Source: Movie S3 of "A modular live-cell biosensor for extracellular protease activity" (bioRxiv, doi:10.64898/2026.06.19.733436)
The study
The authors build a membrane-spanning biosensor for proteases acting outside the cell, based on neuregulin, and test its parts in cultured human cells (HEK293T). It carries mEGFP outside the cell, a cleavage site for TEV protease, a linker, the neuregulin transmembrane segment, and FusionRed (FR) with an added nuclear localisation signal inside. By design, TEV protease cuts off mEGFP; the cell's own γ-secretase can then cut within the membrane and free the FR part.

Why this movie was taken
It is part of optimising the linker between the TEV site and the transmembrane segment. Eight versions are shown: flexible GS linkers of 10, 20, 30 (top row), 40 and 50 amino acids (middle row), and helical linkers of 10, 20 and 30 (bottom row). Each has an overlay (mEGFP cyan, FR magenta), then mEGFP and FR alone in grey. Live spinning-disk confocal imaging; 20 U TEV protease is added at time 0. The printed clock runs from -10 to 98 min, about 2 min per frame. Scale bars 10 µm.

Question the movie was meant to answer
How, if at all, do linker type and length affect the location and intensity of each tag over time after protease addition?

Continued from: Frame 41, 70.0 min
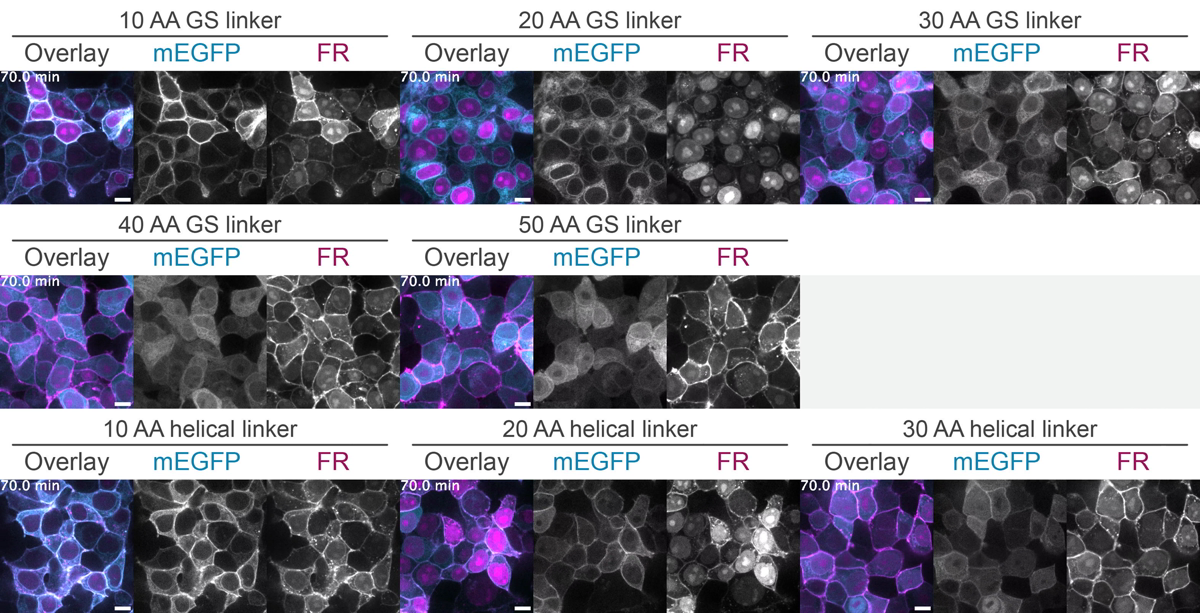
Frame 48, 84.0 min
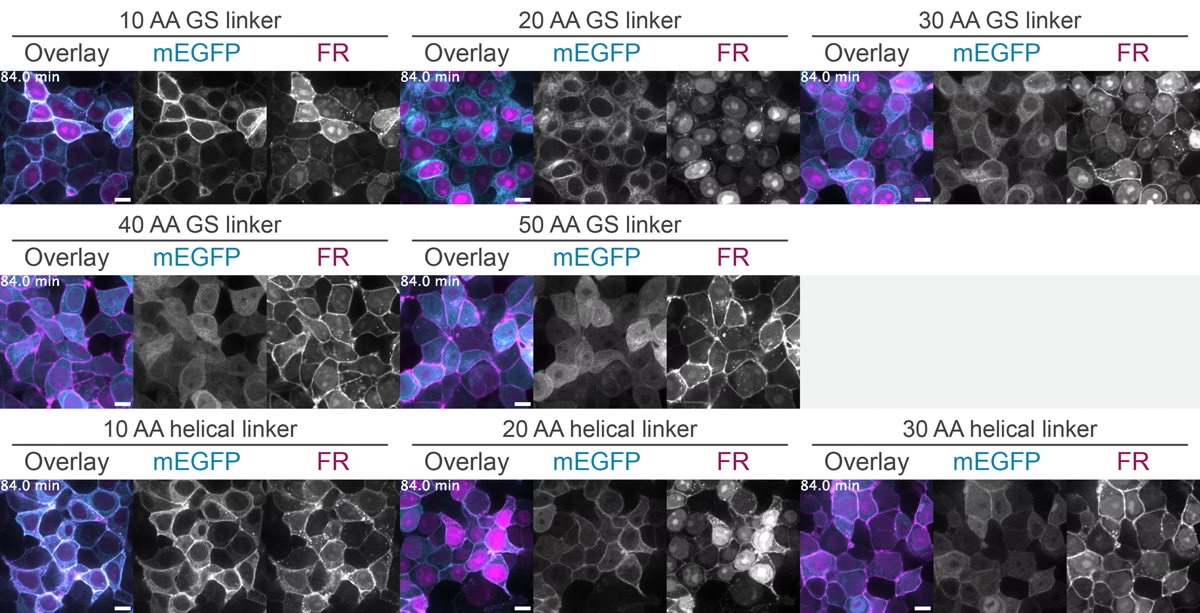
The flexible-linker relays stay close to steady state, so their outcomes now look like a lasting balance of cutting, γ-secretase release, delivery and turnover rather than a passing phase. The 20 AA GS cells keep FR in their nuclei, with almost none at the borders, while reticular and perinuclear mEGFP persists. Even this late, TEV is not emptying that pool, which supports its being intracellular. The 30 AA GS cells keep FR-positive nuclei beside some remaining FR borders.

The 20 AA helical relay has not finished: nuclear FR still rises slightly in several cells, including the puncta-rich one, which changes shape while its rounded nucleus becomes brighter than its punctate cytoplasm. Release therefore continues as border mEGFP runs low. In the 30 AA helical cells several nuclei are now clearly FR-positive, though FR outlines remain strong, so processing is slow and partial.

The 40 and 50 AA GS cells still hold FR outlines, with modest nuclear FR in some 40 AA GS cells. FR puncta move inside the 40 and 50 AA GS cells, so endocytosis may remove some stubs without freeing their FR to the nucleus. The 10 AA borders remain mEGFP-rich.

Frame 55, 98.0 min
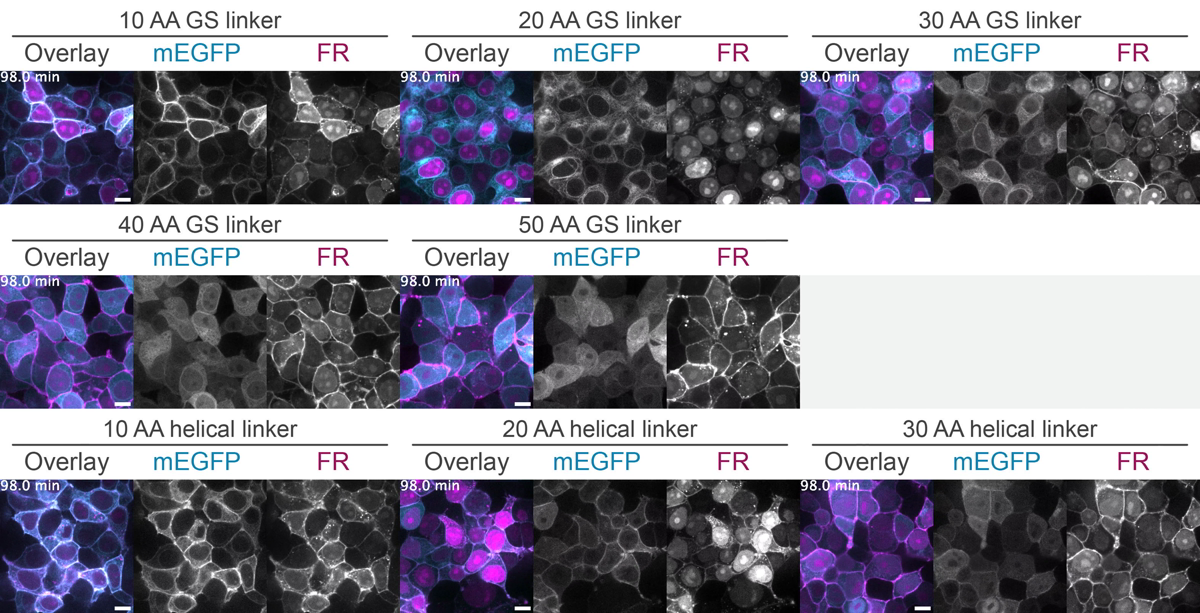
The linkers keep their ranking to the end: over these 14 minutes the cells shift shape and FR puncta move, but no linker changes outcome. The 20 AA GS cells combine efficient shedding with the most complete transfer of FR from border to nucleus. The 30 AA GS and 20 AA helical cells also release much FR but keep some at the membrane. The 40 and 50 AA GS and 30 AA helical cells have lost most border mEGFP yet retain FR outlines, so γ-secretase processing probably limits them; several 30 AA helical nuclei and some 40 AA GS nuclei nevertheless contain FR. The 10 AA borders stay mEGFP-rich, pointing to poor TEV access, although nuclei hold FR in 10 AA GS cells and, faintly, in some 10 AA helical cells.

A thin mEGFP ring around some 40 AA GS nuclei suggests that these cells also hold sensor in the ER and nuclear envelope, besides the diffuse pool.

The movie therefore favours an intermediate, flexible linker: long enough for TEV, short enough for γ-secretase. This movie has no inhibitor or no-TEV control, but a companion movie of the authors' TEV sensor does: with either of two γ-secretase inhibitors, TEV still strips border mEGFP while FR stays at the membrane, and PBS leaves both tags in place. That supports the relay; what limits each linker remains inferred, and unequal expression prevents finer ranking.

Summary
HEK293T cells carry a two-step relay: TEV protease sheds extracellular mEGFP, then γ-secretase, by design, frees NLS-tagged FR from the membrane for nuclear import. Before addition the sensor is largely intact, with both tags on cell borders and most nuclei dark in FR. At time 0 cells with every linker abruptly brighten and draw apart, then recover over several minutes. Companion movies show the same reaction to TEV protease with an uncleavable sensor but not to PBS, so it needs no sensor cutting; -2 min is the safer baseline.

By 2 min, border mEGFP already falls relative to FR with the 30–50 AA GS and 30 AA helical linkers, and by 6 min 20 and 30 AA GS nuclei clearly gain FR. By 28 min the 20 AA GS cells have moved most border FR into nuclei, and they then plateau. The 30 AA GS nuclei rise equally early but level off with some FR still at the border. The 20 AA helical cells respond later, gaining nuclear FR from about 14 min and still slightly at 84 min. The 40 and 50 AA GS and 30 AA helical cells shed mEGFP but keep FR outlines; some 40 AA GS nuclei make a modest early gain, while 30 AA helical nuclei fill slowly from about 42 min. The 10 AA borders stay mEGFP-rich, although 10 AA GS nuclei gain FR, with only a faint, slow gain in some 10 AA helical nuclei.

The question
The movie largely answers it for location. Comparing -2 and 28 min shows that length matters at both steps: 10 AA linkers limit mEGFP loss, 20 AA GS supports shedding and nearly complete FR transfer, and 40–50 AA GS allows shedding but leaves most FR at the membrane. Type matters too: nuclear FR reaches half its final rise at about 13 min with 20 AA GS but nearer 35–40 min with 20 AA helical, and 30 AA helical releases FR later and less than 30 AA GS (14 and 56 min). Intensity is safest compared within cells, because expression differs, bright signals are clipped in the display, and an uncleavable sensor in a companion movie also dims by roughly a fifth over this period. The mechanism has outside support: with γ-secretase inhibitors, the authors' TEV sensor still loses border mEGFP but keeps FR at the membrane, and elsewhere γ-secretase is known to cut receptors whose ectodomains are only about 50 residues long without prior shedding (PMC9549706), so an overlong stub is plausible. Poor TEV access and poor γ-secretase processing of each particular linker remain inferred, because neither control is shown for these versions.

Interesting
1. Many 30–50 AA GS and 30 AA helical cells contain diffuse mEGFP, sometimes reaching the nucleus, before TEV and until 98 min. This may be truncated or mistargeted protein. I am confident of the pool but not its origin. Anti-GFP blots and surface-only anti-GFP labelling would test it.

2. The 20 AA GS cells keep reticular and perinuclear mEGFP with much weaker matching FR. This probably marks ER sensor whose FR has not yet matured, since red proteins often mature more slowly, though a truncated product could look similar. Confidence is moderate. An ER marker plus a cycloheximide chase would test whether FR appears as the pool ages.

3. The 30 AA helical cells separate the two steps in time: border mEGFP is mostly gone by about 28 min, yet nuclear FR climbs mainly after that. A stub that γ-secretase accepts only slowly would explain this; release from internalised stubs would too. FR puncta that move in 40 and 50 AA GS cells could likewise be internalised stubs, although some puncta predate TEV. Confidence is moderate for the delay and low for its route. A dynamin inhibitor, lysosomal markers, and γ-secretase inhibition added at 28 min would test this.

